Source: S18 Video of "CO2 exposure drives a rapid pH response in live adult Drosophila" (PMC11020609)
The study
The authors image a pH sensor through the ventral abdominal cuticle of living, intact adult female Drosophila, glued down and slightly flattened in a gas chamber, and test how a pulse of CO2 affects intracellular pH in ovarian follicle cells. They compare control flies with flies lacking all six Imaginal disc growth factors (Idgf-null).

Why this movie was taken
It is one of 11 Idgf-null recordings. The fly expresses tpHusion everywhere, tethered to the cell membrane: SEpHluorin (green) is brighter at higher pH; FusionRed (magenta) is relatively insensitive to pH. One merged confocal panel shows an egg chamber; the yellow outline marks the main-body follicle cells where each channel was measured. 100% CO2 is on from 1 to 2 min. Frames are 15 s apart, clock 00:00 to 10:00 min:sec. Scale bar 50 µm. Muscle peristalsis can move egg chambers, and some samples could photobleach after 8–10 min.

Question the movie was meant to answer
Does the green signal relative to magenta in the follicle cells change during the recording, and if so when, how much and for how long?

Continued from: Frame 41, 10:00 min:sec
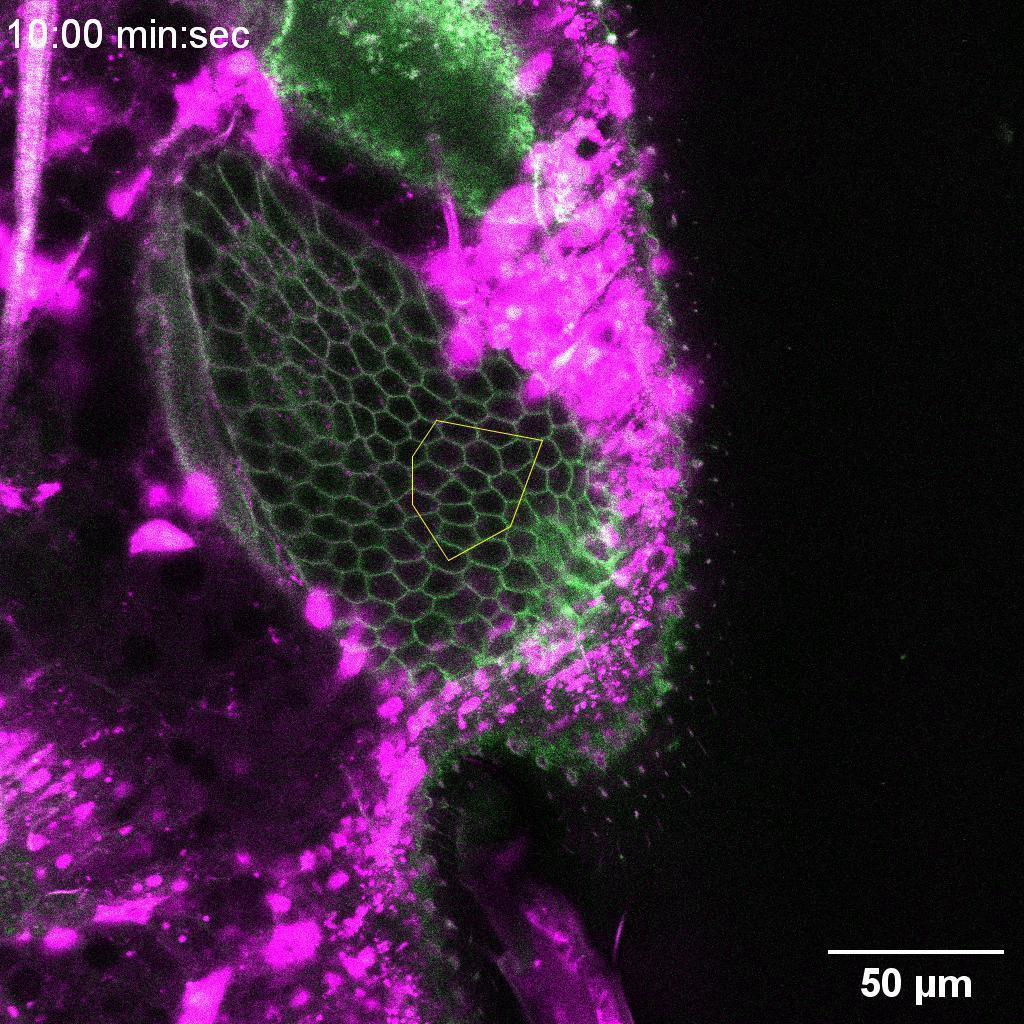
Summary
Follicle cells enclose the germline and normally hold their pH steady with buffers and membrane transporters. CO2 reaches them through tracheae and hemolymph, crosses their membranes and hydrates to bicarbonate and protons, probably helped by carbonic anhydrase. tpHusion, tethered to the cytosolic side of the membrane [PMC7021318], reports the resulting acid load as loss of SEpHluorin relative to FusionRed.

The cells kept a steady baseline through 00:45. SEpHluorin fell by about a fifth at 01:00 and the ratio by more than half at 01:15; it stayed lowest from 01:30 to 02:15. It rose from about 02:30, soon after the gas stopped at 02:00, was halfway back at 03:30, slowed from 04:15 to 06:00 and reached its starting value at 06:15. After that it stayed near or up to a fifth above baseline, with swings of about 10% that accompanied movement. CO2 washout probably drives much of this return, with some acid export.

The mosaic stayed continuous throughout. CO2 also affected the body: the abdominal wall moved outward during the pulse, and the organs lay nearly still from about 02:15 to 04:15 before movement resumed. The elongated tip cells, the streaks by the body wall and the stronger SEpHluorin there were all present before CO2, so none is a product of the pulse or of uneven recovery.

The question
Yes, the ratio changes. Taking the displayed channel means inside the outline, with the average of 00:00–00:45 as 1, it is 0.78 at 01:00, 0.47 at 01:15, 0.35 at its lowest (01:45), 0.46 at 02:45, 0.68 at 03:30, 0.84 at 04:15, 0.85 at 05:45, 1.0 at 06:15 and 1.1 at 10:00. It is below half of baseline for about a minute and three-quarters, and clearly below baseline for about five minutes.

These numbers answer when and how long well, and how much only as a displayed ratio, not as pH: SEpHluorin is near its floor at the minimum, FusionRed itself dims by about a quarter then, probably from depth, and movement changes the cells inside the outline.

Three control recordings show the same kind of fall, to between about a fifth and a third of their starting ratio, and pass halfway recovery between about 03:00 and 05:00. This fly and two other Idgf-null recordings pass it between 03:30 and 04:30. This small sample shows no obvious defect without the Idgfs, and cannot exclude a modest one.

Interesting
1. The follicle cells may end more alkaline than they began: the ratio is about 10% above baseline at 10:00. Acid export or bicarbonate uptake during the load could overshoot once CO2 leaves. Small end-point excesses also occur in control recordings, so this is unlikely to need loss of the Idgfs. Confidence is low: FusionRed ends about 7% dimmer, and movement alone gives swings this large. No-CO2 recordings and transporter knockdown in follicle cells would test it.

2. The abdominal wall moves outward by about 3–14 µm, depending on level, between 01:15 and 02:00, and returns slowly, fully only by about 07:30. The organs become still with a lag and restart at about 04:30. CO2 probably relaxes or paralyses muscle. The displacement and stillness are clear, their cause is not. Organ movement also dips near 02:00 in control and other Idgf-null recordings, but for very different lengths of time. Tracking the wall in several flies, with nitrogen or air pulses, would test it.

3. Some puncta among the follicle cells keep FusionRed without SEpHluorin while the borders recover (05:15), and may be acidic endosomes or lysosomes; a proton-pump blocker alkalinises vesicles in dissected follicles [PMC6588877]. Confidence is low: such puncta are commonest during the trough and fall back to starting numbers by 10:00, so many may simply follow cytosolic pH or focal plane. Lysosome markers, z-stacks and the same blocker applied with this sensor would test it.

